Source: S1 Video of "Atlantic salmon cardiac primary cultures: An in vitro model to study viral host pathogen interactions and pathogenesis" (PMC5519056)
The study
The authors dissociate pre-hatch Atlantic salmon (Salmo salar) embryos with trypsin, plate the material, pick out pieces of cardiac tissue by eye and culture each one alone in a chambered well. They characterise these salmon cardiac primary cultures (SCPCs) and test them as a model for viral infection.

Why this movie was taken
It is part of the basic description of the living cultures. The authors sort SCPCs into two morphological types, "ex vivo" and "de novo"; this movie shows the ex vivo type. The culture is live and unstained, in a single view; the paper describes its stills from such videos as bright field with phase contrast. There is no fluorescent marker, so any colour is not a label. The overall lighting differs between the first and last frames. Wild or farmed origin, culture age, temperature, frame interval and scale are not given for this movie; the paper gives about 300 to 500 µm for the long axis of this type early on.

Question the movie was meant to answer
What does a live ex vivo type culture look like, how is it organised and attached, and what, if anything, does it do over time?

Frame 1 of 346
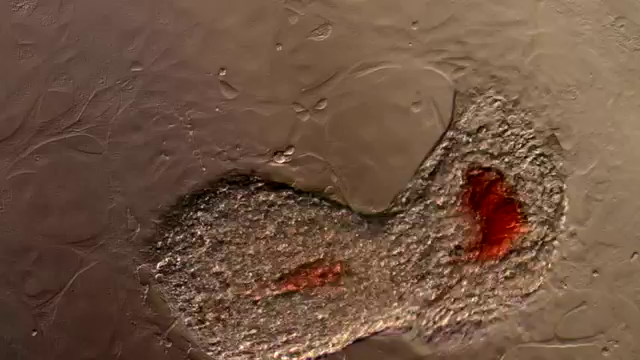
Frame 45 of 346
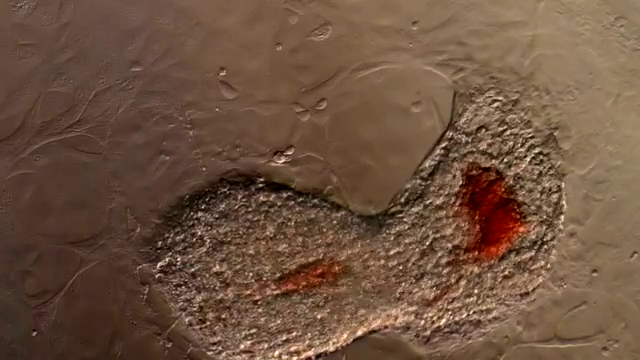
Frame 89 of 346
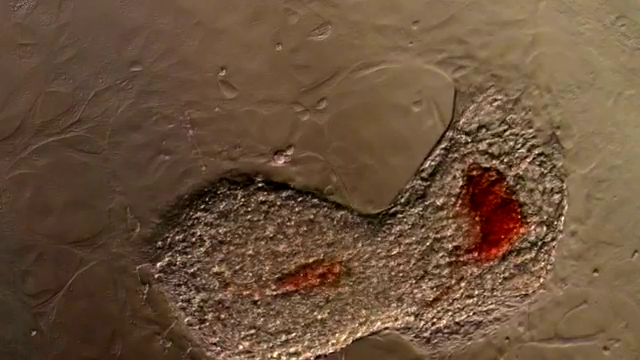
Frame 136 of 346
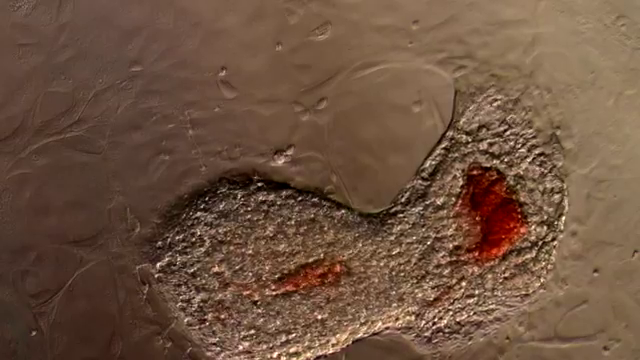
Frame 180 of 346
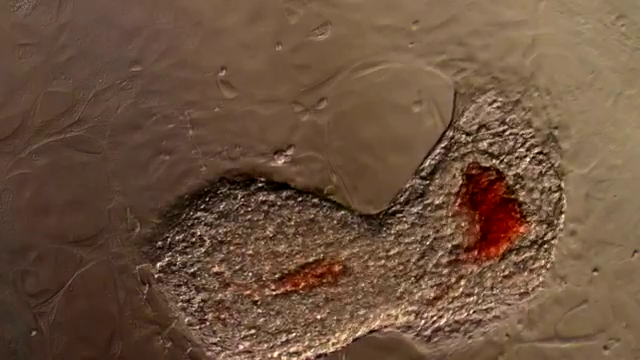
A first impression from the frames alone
A fixed chamber-like order and delay survive in an explant without circulation. Frames: the steeper lobe contracts first and the other follows 4–5 frames later, about a quarter of a cycle, in every beat that could be followed. The other lobe shrinks while the steeper one recovers, so it is not simply being pulled. Knowledge: fish hearts slow the impulse in the atrioventricular canal (PMC7895799). Inference: an atrium, a working canal and a ventricle may have come through trypsin dissociation together. That would make this culture more heart-like than the background states, and a readout of virus effects on conduction as well as on beating. Slow conduction through ordinary or damaged tissue at the neck could give the same delay.

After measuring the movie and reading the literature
Cultured salmon heart beats lobe after lobe
In one two-lobed piece of salmon embryo heart growing in a dish, the right lobe squeezed first and the left followed about a quarter of a beat later in all 14 beats measured, with the timing changing abruptly near the narrow neck; whether the neck is a true slow heart junction was not tested.

The deciding tests, electrical or calcium imaging, chamber stains and cutting the neck, do not exist for this movie. What follows is contraction timing in one culture.

The movie shows a two-lobed, blood-containing piece of salmon embryo heart beating on a dish. I measured how much each patch shrank in every frame. The right lobe led in 14 of 14 scored beats: nine in the first part and five under quite different lighting later. In the nine early beats the left lobe followed 4.65 ± 0.12 frames later in a 19.35-frame cycle, about a quarter of a beat. The left is stretched slightly while the right squeezes, then shrinks 4-7% while the right recovers, so it contracts actively. The first reader's observation therefore holds.

In the average of the nine early beats, timing is nearly flat across the right lobe and jumps four to five frames near the neck, within a blur of 20-30 pixels. A real frame warped with a steady wave gave a ramp through the same analysis and one warped with a step gave a step; the tissue looks like the step. Some details do not help. The left lobe is latest right beside the neck and again at its weakly moving far end, so no outward spread is seen. At the neck itself the two lobes' signals mix. The other culture type gave no clear lag, but only two of its contractions were readable.

The likeliest reading, about 75%, is that atrium, slow atrioventricular canal and ventricle stayed joined. Fish hearts are slow at that canal, and zebrafish embryos show it by 52 hours. Two alternatives survive. Chick heart fragments pushed together also beat one-to-one with a lag, so a damaged or re-coupled neck could do the same. And the slight stretch before the left lobe fires, with the authors' note that touch can start beating, leaves mechanical triggering open.

The paper already interprets this type as an embryonic heart with atrium and ventricle, and Fig 4A appears to show this culture. It reports whole-culture beating rate; I found no lobe order or delay. Explanted zebrafish heart tubes are known to form chambers and a canal in culture. What is left as new is one measured example in salmon of an expected property. It may serve as a quality check. That it could report virus effects on conduction is a suggestion, not something this movie tests.

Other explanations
1. Damaged tissue, or two pieces that re-coupled at the neck (about 14%). For: embryos were trypsinised and cut; chick heart fragments pushed together reach 1:1 beating, and nearly 80% of atrium-atrium and atrium-ventricle pairs beat with a lag over 33 ms (PMC7552607). Against: continuous outline and blood in both lobes. Not excluded.
2. Mechanical triggering of the left lobe by the right (about 7%). For: the left is stretched about 0.5% first; the authors say gentle touch can start beating; motion helps synchronise chick atrial fragments. Against: nothing measured; the lag varies too little to test it.
3. Uniformly slow spread through the whole strip (about 2%). The averaged profile is a step, and a synthetic wave gave a ramp.
4. Passive pulling (about 1%). The left shrinks 4-7% below rest while the right recovers.
5. Lighting, drift or splice artefact (under 1%). The order holds in 9 of 9 early and 5 of 5 late beats, though the late background shifts by up to about 0.8 px.
Ventricle-first beating (reversed chamber identity) has no marker against it; the brief leading contraction argues only mildly for an atrium.

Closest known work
Nearest: PMC5747520 (opened at passages), cell-by-cell calcium maps of zebrafish hearts at 36-52 hpf: fast chambers, slow AV canal. Same spatial pattern; differs in species, in measuring calcium, and in using electro-mechanically uncoupled hearts.
PMC7895799 (opened at passages): trout; states sequential contraction and AV-canal slowing, measures AV ion currents; not an embryo culture.
PMC3439475 (opened at passages): AV canal slow muscle in zebrafish, frog and lizard; base-to-apex ventricles, which I did not see here.
PMC8354640 (opened at passages): zebrafish heart tubes explanted at 26 hpf form atrium, ventricle and canal in culture; passages read give no delay.
PMC7552607 (opened at passages): chick fragments re-couple with a lag; supports a rival.
PMC4019527 (opened for key words, no match): isolated adult zebrafish hearts beat for days in culture.
PMC5519056 (source, opened): chambers named, no timing found.
Left as new: a measured lobe order and lag in one cultured salmon embryo heart. I found none in searches 22-24, 28-30, 35, 36 and 39, which cover open papers by title and abstract only.

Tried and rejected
Uniform wave: disfavoured by one averaged profile with two synthetic controls. Passive pulling: disfavoured by strain sign. Lighting artefact: order holds in the 5 late beats. Blood transfer between lobes: none resolved. Direction of spread within a lobe: not claimed, timing is non-monotonic. Delay in milliseconds and conduction speed: not computed, since there is no frame interval and the Fig 4A bar would make this culture smaller than the 300-500 µm in the text. The early flow was not repeated with another reference frame; the late frame-to-frame method is the only independent check. The first late-segment run failed for memory and was replaced by a check.

